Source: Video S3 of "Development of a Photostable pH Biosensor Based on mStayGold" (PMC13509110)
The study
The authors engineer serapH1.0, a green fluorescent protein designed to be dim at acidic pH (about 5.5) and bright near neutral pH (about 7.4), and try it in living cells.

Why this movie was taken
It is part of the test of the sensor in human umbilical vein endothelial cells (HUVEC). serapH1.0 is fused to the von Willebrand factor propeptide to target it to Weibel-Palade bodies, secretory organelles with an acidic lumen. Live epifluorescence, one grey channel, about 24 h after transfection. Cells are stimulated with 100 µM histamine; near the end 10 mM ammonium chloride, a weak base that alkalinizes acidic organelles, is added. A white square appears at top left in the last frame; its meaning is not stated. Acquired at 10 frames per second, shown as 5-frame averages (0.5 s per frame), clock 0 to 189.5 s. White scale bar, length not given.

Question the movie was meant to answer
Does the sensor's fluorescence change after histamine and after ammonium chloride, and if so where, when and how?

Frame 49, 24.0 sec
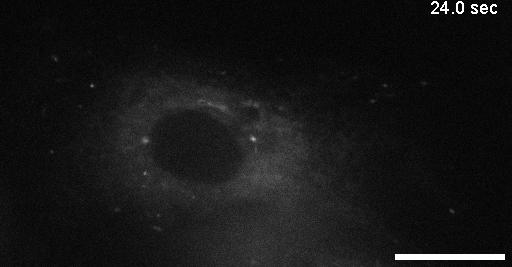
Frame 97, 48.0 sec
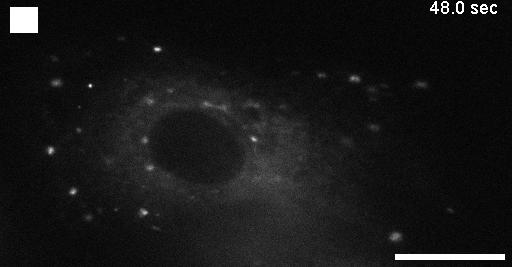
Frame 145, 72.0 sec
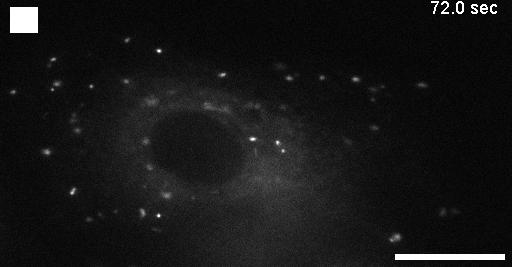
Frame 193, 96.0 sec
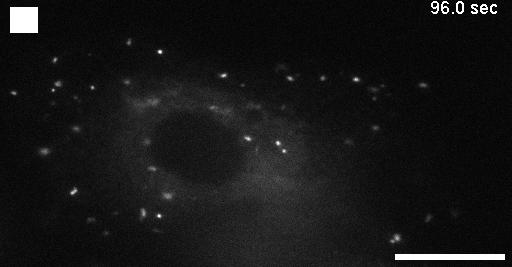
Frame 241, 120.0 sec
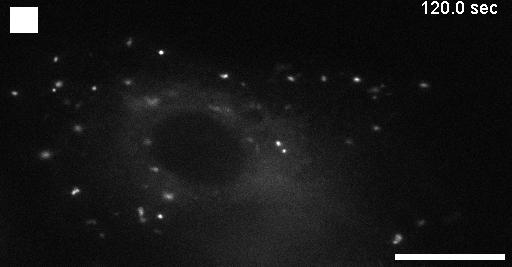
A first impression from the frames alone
One organelle appears to go bright, dim and bright again in place: possible loss of acidity, reacidification and ammonium relighting with cargo retained. Seen: it brightens slowly from about 12 s, before the square appears, fades over a few seconds around 113-115 s while its two bright neighbours hold, leaves a faint remnant, then regains strong signal in the first second of the ammonium phase. Established: a dim remnant could be emptied or acid-quenched, and a weak base relights only quenched sensor. Inference: the organelle kept its sensor and regained acidity within seconds, perhaps after a narrow pore closed or its proton pumps restarted. Because the first rise preceded the probable histamine addition, this may be spontaneous pH cycling rather than evoked fusion.

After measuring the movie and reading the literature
One spot brightens, dims, then ammonium relights it
In one of three filmed vessel-lining cells, one small spot beside the nucleus slowly tripled in brightness, dropped back near its starting level within a few seconds and was relit beyond its earlier peak by ammonium; either one organelle partly lost and regained its acidity, or one organelle emptied next to a second acidic one.

This is one spot in one of three cells. The tests that would decide it (a pH-insensitive second tag, bafilomycin, extracellular acid pulses, a z-stack) cannot be run on these movies, and one test that could be run came out against the simple reading.

The sensor is dim in acid and bright near neutral pH. A spot that dims has either become acidic or lost its sensor. Ammonium relights acid-quenched sensor but not an emptied organelle.

What is seen: the spot was already bright at frame 1 and rose from about 1080 to 2900 units before the square at 38.5 s, then to about 3750 by 80 s. At 113.1 s it fell with a time constant near 1 s to about 29% and stayed flat for about 40 s. Two neighbours and the adjacent rod held steady, ruling out a focus jump. In ammonium a spot appeared within about half a pixel of the remnant and rose about 9-11 times, beyond the earlier peak, despite clipping. The bright neighbours gained nothing. Acid-quenched sensor was therefore very probably present at that site.

What is not shown is that the relit sensor is the one that faded. For one organelle: the level returned close to its start, no comparable blob lay nearby in the first frames, chance overlap is about 1% if spots are placed at random, and no cloud or flash marked the fade. Against it: the component that vanished was compact and centred 1.0 pixel (about 0.2 µm) from the broader remnant, well beyond fit error, and the remnant is rounder than the starting spot. Rounding and slight movement could explain this, but so could two organelles, one emptying beside an acidic one. Published proregion dispersal, with a half-time of 2.6 s at 37 C, makes that ordinary. I give each about 40%. Transient fusion with resealing, established in outline for these organelles, gets about 10%, because the onset was slow and preceded the square.

No case repeats in the two other movies; the moving-rod candidates were checked by eye and rejected. A few other puncta also brightened before the square, though their tracks are less reliable.

The source text, captions and supplement do not mention the event; the Figure 5 image was unavailable. The nearest paper opened, PMC4169479, shows cargo-retaining transient fusion. Only the slow rise, quick return and ammonium relighting in one spot remain possibly new, and the mechanism is untested.

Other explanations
1) Two organelles (about 40%): a bright, compact one loses its VWFpp at 113 s, and a broader, dim, acidic one about 0.2 µm away is relit. For: 1.0 px offset and different shape of lost and remaining components; published proregion-EGFP dispersal half-time 2.56+/-1.78 s at 37 C (PMC3214045) fits the fade; crowded area. Against: no separate remnant seen early, so it must have arrived or become visible later; low chance overlap; no cloud or upstroke (though 0.5 s averaging could hide a cloud, and an already bright organelle need not flash).
2) Transient fusion with pore closure and reacidification (about 10%). For: cargo-retaining fusions are known in WPBs and post-fusion rounding is expected. Against: slow onset before the square; peak only about 35-45% of the ammonium level.
3) Partial cargo loss from one organelle (about 5%). Against: relit signal exceeds the earlier peak.
4) Axial movement (about 3%). Against: rod and neighbours steady; only slight widening.
5) Bleaching, saturation or splice (under 2%). Against: relighting; frames 200 and 223 unsaturated by the count; no frame jump at the fade.

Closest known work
Nearest: PMC4169479 (opened, passages). Same: WPBs that fuse transiently round up and keep proregion-EGFP. Differs: evoked fusion; no reacidification or ammonium relighting in the passages read. What would be left as new is only the slow, pre-square rise followed by a quick return with later ammonium relighting, in one spot.
PMC5558267 (opened, passages): lingering-kiss WPBs, about 10% of events, eventually reseal. No single-organelle pH cycle in passages read.
PMC3843139 (opened, passages): pores may flicker before closing; proregion retained in rare events.
PMC3214045 (opened, passages): proregion leaves fused WPBs in seconds; this would make rival 1 ordinary.
PMC9242466 (opened, passages): V-ATPase acidifies WPBs; no single-organelle kinetics in passages read.
PMC11771901 (opened, passages): WPB calcium sensors; no spontaneous pH events in passages read.
Babich 2008 (Blood) is known only through citations. Searches on reacidification gave no matching WPB report in titles or openings.

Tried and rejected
Rod tracking by Gaussian fit failed after about 30 s by hopping onto the target, and the first rod aperture was unreliable; replaced by a column profile. Clipped post-ammonium fits were replaced by a fit excluding saturated pixels. A second fading spot in the main movie (y,x 215,143) looked like a splitting or moving post-fusion structure with little relight. other2 rod candidates were movement. The first reader's 12 s onset was rejected. Testing the lost component against the remnant went against a single organelle and lowered my probability from about 50% to 40%.

